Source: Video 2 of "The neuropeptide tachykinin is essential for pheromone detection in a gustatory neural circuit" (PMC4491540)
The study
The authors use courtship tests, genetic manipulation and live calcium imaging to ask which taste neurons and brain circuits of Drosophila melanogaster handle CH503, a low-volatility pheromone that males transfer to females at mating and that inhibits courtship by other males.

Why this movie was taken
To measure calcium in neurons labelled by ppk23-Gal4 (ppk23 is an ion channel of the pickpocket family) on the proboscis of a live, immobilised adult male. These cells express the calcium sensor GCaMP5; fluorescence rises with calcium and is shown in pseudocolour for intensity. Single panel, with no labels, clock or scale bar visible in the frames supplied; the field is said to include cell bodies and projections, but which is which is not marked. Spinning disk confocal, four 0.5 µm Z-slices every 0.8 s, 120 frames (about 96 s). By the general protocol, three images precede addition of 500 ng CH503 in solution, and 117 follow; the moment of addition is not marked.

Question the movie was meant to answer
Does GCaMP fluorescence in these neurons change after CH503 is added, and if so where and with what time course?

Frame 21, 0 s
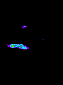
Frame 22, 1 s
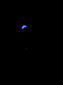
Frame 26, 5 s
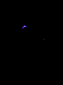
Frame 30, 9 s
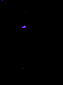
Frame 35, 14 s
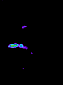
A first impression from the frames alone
The elongated structure's flashes recur at a loose rhythm of roughly ten images. Seen and logged: flashes at about frames 9, 21, 35, 49, 59, 69, 84 and 93-94 are 9 to 15 images apart, or about 7 to 12 s at 0.8 s per image. Weaker or inner-only events at about frames 45 and 75 fall off the beat, and later jumps at about frames 101, 107 and 113 come closer together. The notes list the flashes but do not consider a rhythm. Inference: a slow burst generator in one neuron, or rhythmic muscle or haemolymph movement lifting the tissue into the thin imaged depth. A third option is aliasing: with one stack per 0.8 s, a much faster pulse near a multiple of 1.25 Hz would appear as a slow beat. Choosing which events count can create regularity, so this is only suggestive.

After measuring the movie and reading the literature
Repeated taste-nerve flashes without a steady beat
A nerve process in one fly's proboscis flashes 10 to 13 times in 96 seconds, spaced more evenly than chance but with no steady beat, and the paper already calls this bursting.

No test of cause could be run: there is no second frame rate, calcium-independent marker, solvent movie or second proboscis. What can be tested is whether the flashes are real, rhythmic and local.

They are real. The elongated process below the bright pair gives ten events, at frames 9, 21, 35, 45, 49, 59, 69, 75, 84 and 94, the same at thresholds of 300 and 500. Each lasts one or two frames. Later the inner cells jump at 101, 107 and 113, making 13.

A steady rhythm is not shown. The reader set aside frames 45 and 75, though 75 is stronger in the outer process than three events that were kept. Over 13 events intervals run from 4 to 14 frames, mean 6.9 s. They are more even than random placement (P<=0.001), but a four-frame dead time leaves P=0.02, or 0.06 with a fourteenth event. Of six periodicity tests, five are not significant; only the autocorrelation of the ten outer events reaches P=0.034, uncorrected. The best periods disagree (5.0, 6.1 and 12.2 frames). Simulated clocks with CV 0.15 are detected in 90% of runs, but with CV 0.33 in only 16%, so a loose rhythm remains possible. Intervals shorten over 13 events (P=0.037) but not significantly over ten.

The flashes are mostly local. The bright pair drops on 1 of 10 testable events, and in-plane shift is at most 0.10 px on seven other flash frames; a 0.5 px control shift is recovered. The exception is frame 93, where three structures dim together, another brightens and the field shifts 0.42 px. I infer tissue or focus displacement there, although it outlasts the flash. The crescent also dims on 4 of 7 testable events, but often does so otherwise. Small vertical movement and the first three flashes remain untested. Fast loss fits GCaMP decay but cannot exclude motion, because the display hides everything below dF/F 0.07.

Neither other movie has this interval: Video 3 flickers near 0.55 Hz, beside its sampling limit, and Video 1 is tonic.

The authors already call the projections bursting in the Video 2 caption, and Figure 3-figure supplement 4B prints two of these flashes without intervals. Only the foreleg is called periodic or oscillatory. What is left as new is interval statistics from one animal, best read as irregular recovery-spaced transients. The finding is ordinary.

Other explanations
(1) Movement or focus as main cause, about 30%. For: frame 93 (1 of 10 testable events for the bright pair); crescent drops on 4 of 7; four 0.5 um slices only. Against: no bright-pair drop on 9 of 10, no in-plane shift on the other seven events measured, no event-locking in six ROIs. Frames 9, 21 and 35 are untestable because the rest of the field is nearly dark.
(2) True slow clock in one neuron, about 10%. For: sub-random CV; autocorrelation P=0.034 for ten events. Against: 5 of 6 periodicity tests not significant, best periods disagree, intervals 4-14 frames and drifting.
(3) Aliasing of a fast pulse, about 5%. A pulse faster than the frame should appear in nearly every stack (inference; exposure duty unknown); not testable without a second frame rate. It is a greater concern in Video 3, with power beside the sampling limit.
(4) Event selection and the 0.07 cutoff add apparent regularity: leaving out 45 and 75 (and 101 on) gives CV 0.18 instead of 0.31-0.34.
(5) Spliced frames: not supported. Zero differences occur only among early frames that are black under the threshold.

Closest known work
PMC4491540 (source, opened): nearest. Same recording, already called bursting; periodic/oscillatory only for the foreleg. Left as new: interval statistics for one movie, with no consistent period.
PMC9207677 (opened): bumblebee mouthpart taste neurons burst to sugar; similar idea, but bursts recur within 1 s, other species and stimulus.
PMC5818553 (opened): GCaMP decay at fly motor terminals; timescale only.
PMC11813078 (opened): proboscis extension in free flies; no 10 s rhythm in the passages read.
PMC2944847, PMC6121077 (not opened, abstracts): mosquito pumping and heart reversal; possible movement sources, not tested here.
PMC3967927, PMC3305452, PMC3925318, PMC10864365 (not opened, abstracts): ppk23/ppk25 neurons; no slow burst rhythm in the openings.

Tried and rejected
Autocorrelation with positive control: significant only for the ten-event set. Rayleigh scan: none of three sets significant; its mean R for simulated clocks (0.84 at CV 0.10 to 0.56 at CV 0.33) shows it is weak for loose rhythms. Event-locked change in six ROIs: none significant. Unsaturated-pixel ratio and in-plane registration with a 0.5 px control: only frame 93 stands out in the bright pair. Centroid drift of the bright pair: confounded by growth of the above-threshold area. Decay kinetics: undecided because of the floor. Pre-stimulus test: frames 1-3 are dark here, too short to show that CH503 is needed; in Video 3 a full flash occurs at frame 2, before addition if the general protocol applies. Literature searches for slow bursting in fly taste neurons, proboscis rhythm and heart reversal: no direct match.

